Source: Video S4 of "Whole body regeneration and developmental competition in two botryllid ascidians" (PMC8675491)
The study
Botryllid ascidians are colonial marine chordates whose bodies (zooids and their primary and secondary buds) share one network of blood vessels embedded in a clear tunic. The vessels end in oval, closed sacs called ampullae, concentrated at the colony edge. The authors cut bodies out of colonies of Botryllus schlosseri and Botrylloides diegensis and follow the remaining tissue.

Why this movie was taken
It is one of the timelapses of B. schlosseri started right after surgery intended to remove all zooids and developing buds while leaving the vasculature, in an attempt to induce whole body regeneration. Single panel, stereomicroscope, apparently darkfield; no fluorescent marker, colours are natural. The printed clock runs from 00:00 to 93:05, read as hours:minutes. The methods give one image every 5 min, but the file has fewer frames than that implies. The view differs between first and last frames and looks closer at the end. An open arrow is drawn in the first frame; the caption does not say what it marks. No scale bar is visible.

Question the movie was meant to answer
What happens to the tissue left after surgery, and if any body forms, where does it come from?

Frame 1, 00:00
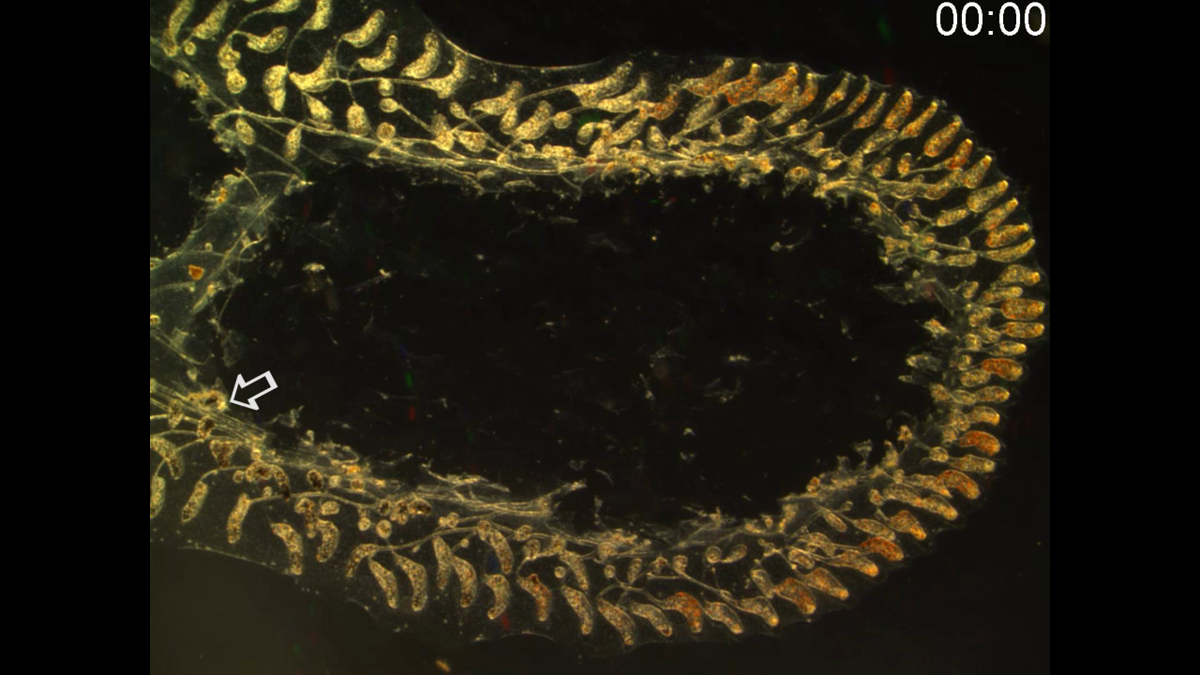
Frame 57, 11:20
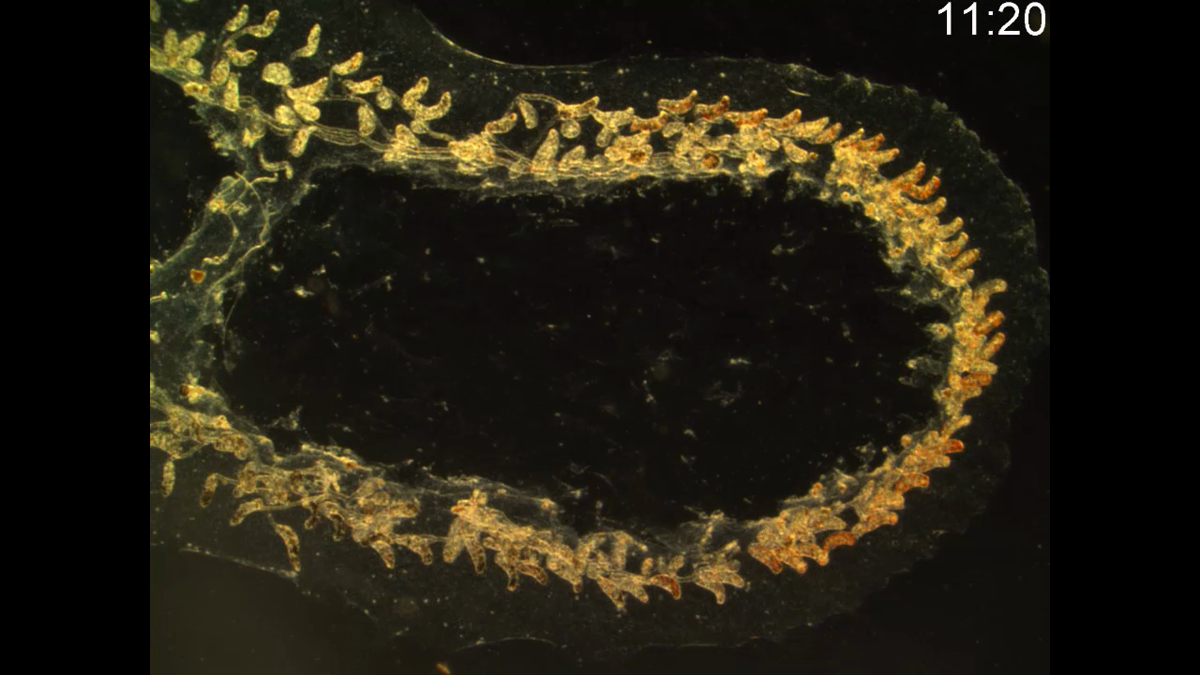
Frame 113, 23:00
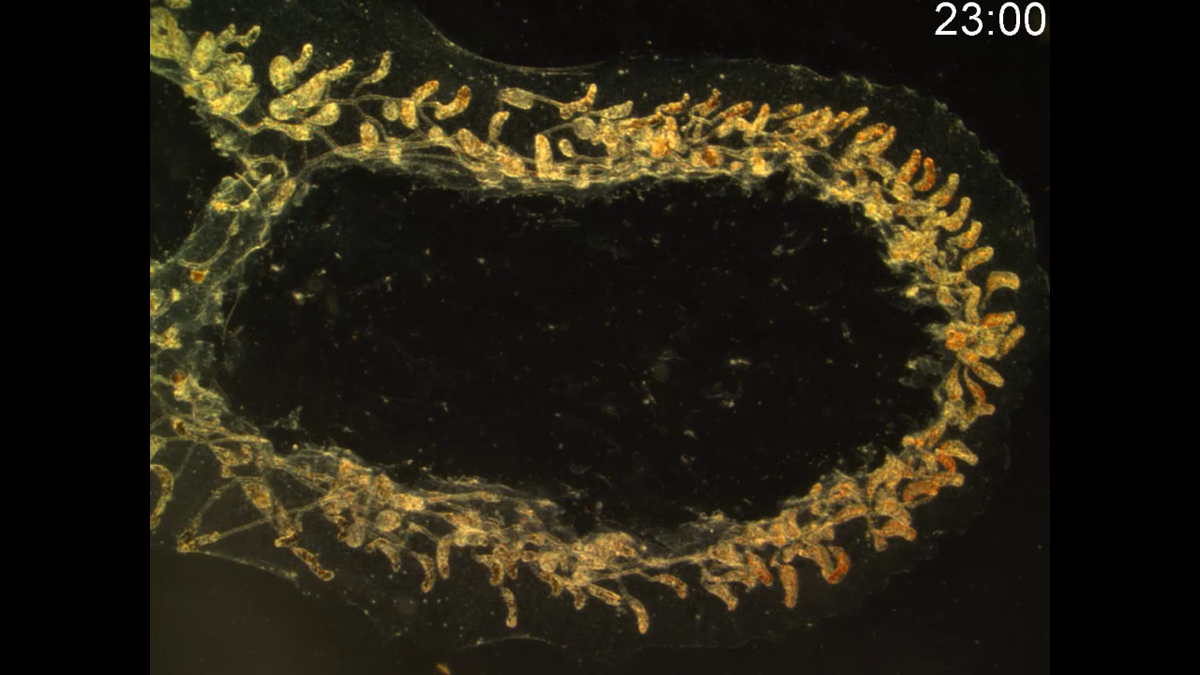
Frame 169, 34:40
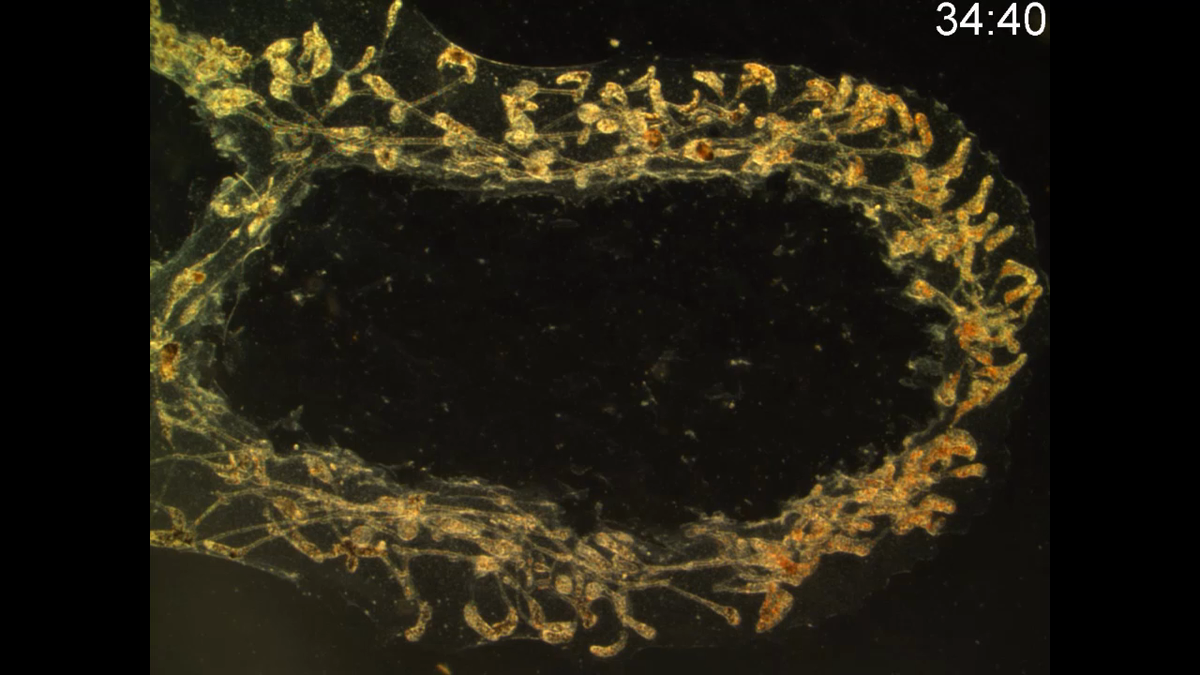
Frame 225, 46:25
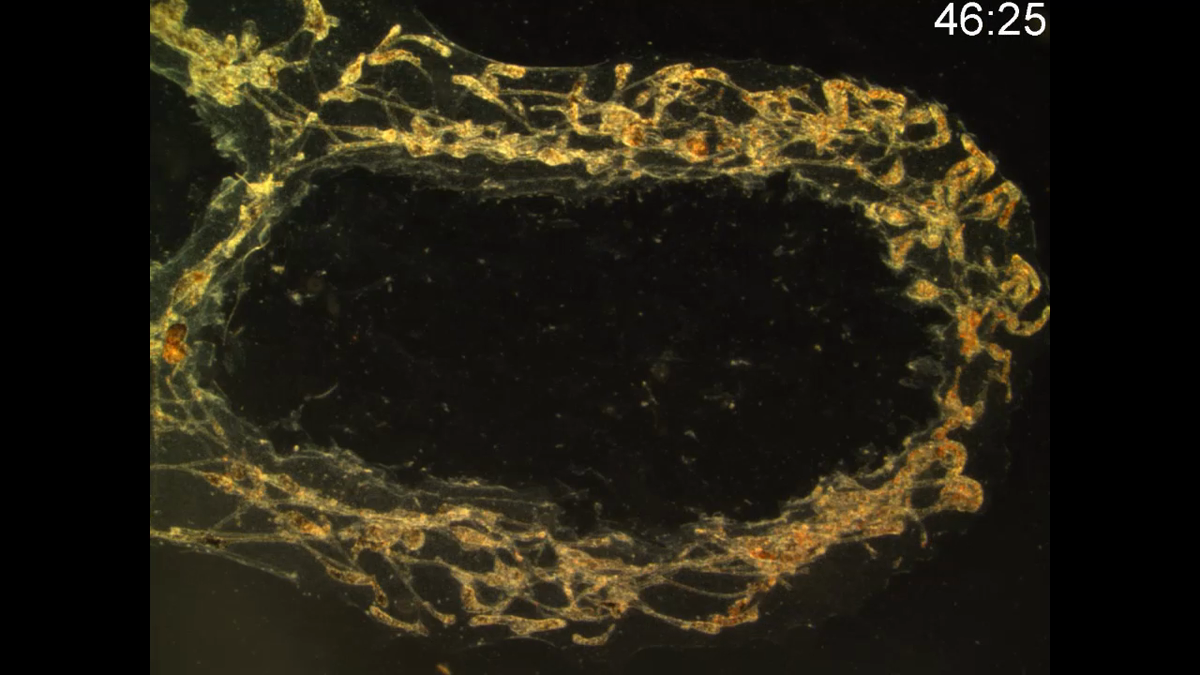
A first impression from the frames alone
A scrap left at the wound edge rounds up, travels to the bridge and grows there. Seen: the arrowed streak with a pale lobe becomes a compact ball within about 5 h, leaves the rim, moves onto the bridge and becomes two enlarging pigmented bodies. It moves while nearby vessels first retract and then re-extend, and slows where vessels converge. Known: other films of this study show left-over buds migrating toward vessels. Inference: it is a missed bud that reaches a blood supply. What drives it is open: epithelial crawling, towing by an attached vessel, or tunic cells and matrix carrying it. Travel against the direction of neighbouring vessels argues against simple bulk drift.

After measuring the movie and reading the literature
Missed bud moves to vessels, then regrows
A bit of bud tissue missed by the surgeon rounds up, moves through the colony's clear coat, meets a blood vessel and grows, which the source paper already says about this very movie; in this one case the move has a near-stop in the middle, a pattern that did not appear in the one other movie that could be checked.

The tests that would settle identity and cause (histology, labelled bud or blood, vessel cutting) cannot be run on this file. The one test of the two-stage pattern in another movie came out against it: in S5 the bud moves without a stall and without a rise in flicker, although that film ends about when contact is made.

The arrowed scrap is real and it moves. A streak on the cut rim becomes a compact brown ball leading a pale mass within about five hours. It travels 76 px net, roughly 0.8 mm by the scale bar of Fig. 1D, which is the same field. The rim and a tunic fibre shift at most 4 px after the first hours, and early relaxation is 3-7 px the other way in x. Drift is not the cause.

Three details of the first reading need correcting. The move is not a single slowing run: it nearly stalls at 17-22 h, then restarts at 3.4 px/h. Travel against the vessels holds only early; the nearest vessel withdraws, then returns and meets the ball by about frame 92, and later a bridge ampulla moves almost in step with it. The two pigmented bodies are probably one bud and one blood-filled lobe: the brown part flickers 15.8% per frame against 4.3% for the orange part, and the close-up shows one rounded body. The match between the two magnifications is poor, so this remains inference.

Ball flicker rises from frame 110, as movement restarts, while vessels elsewhere and tunic show no rise. Blood entering is the likely cause, but shape change or motion could contribute. What drives the early movement is unknown.

Migration from the cut edge repeats in 1 of 1 testable movie. In S3, with buds removed, no large orange body was found in 13 sampled frames; the control is weak, since orange ampullae also score in S4.

The source paper already reports the event for this movie, in the caption and text, in Fig. 3 stills and in Table S4, which says migration within 24 hours to fuse with the vasculature. Ricci et al. 2022 filmed the same kind of event in 9 colonies, showed vesicles in fixed samples, and proposed both fragment chemotaxis and vessel sprouting.

The finding is therefore ordinary for this study. What remains is the stall-and-restart timing of a single object. Following several buds with labelled blood, and cutting the contacting vessel before and after about 20 h, would test it.

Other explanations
(1) Bulk tunic drift or wound contraction, about 3%: early shifts are 3-7 px and opposite in x, later at most 4 px.
(2) Towing by an attached vessel from the start, about 12%: no vessel to the ball is visible at frames 36-68 and the nearest one withdraws while the scrap advances. For: a pale extension joins the scrap to the rim, and a tether below resolution is possible.
(3) Carriage by tunic cells or local matrix, about 10%: fixed specks stay put; single cells cannot be seen.
(4) The scrap is pigment cells or a torn vessel end and the bud arises beside it, about 10%: for, the imperfect 60:10/60:20 match and the blood-like flicker of the brown part; against, continuous tracking of the compound object up to 60 h and the source's identification.
(5) New body made by the vasculature, about 3%: source reports 0 of 128 clean surgeries.
The first four are partly about mechanism and are not mutually exclusive with bud identity.

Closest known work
PMC8675491 (source, opened by passages): same movie, same claim, fusion within 24 h; no kinetics seen.
PMC8882763 (Ricci et al. 2022, opened by passages): same species; 50-70 um left-over fragments near the cut move to the vasculature, are surrounded and develop (9 colonies filmed); fixed samples show double monolayer vesicles. It proposes chemotaxis of the fragment and vessel sprouting toward it, so the reader's open question is already posed there. It differs in attributing fragments mainly to adult zooid remnants.
What is left as new: only a stall and restart timing in one object.
PMC4173039 and PMC3988187: search hits only, not opened.

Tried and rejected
Tracking of free debris, a speck and the pigment triangle after frame 140 failed and was not used. The triangle patch (200,288) was centred about 10 px below the triangle itself, so I no longer cite it as a drift marker. The pale-mass tracker after frame 80 locked on stationary residue. Automatic registration across 60:10/60:20 gave impossible coordinates; landmark fit has residuals of 5-18 close-up px. One script ran out of memory. General two-stage claim rejected: S5 shows no stall. S3 colour search is weak as a control. Vessel-matrix literature search returned nothing relevant.

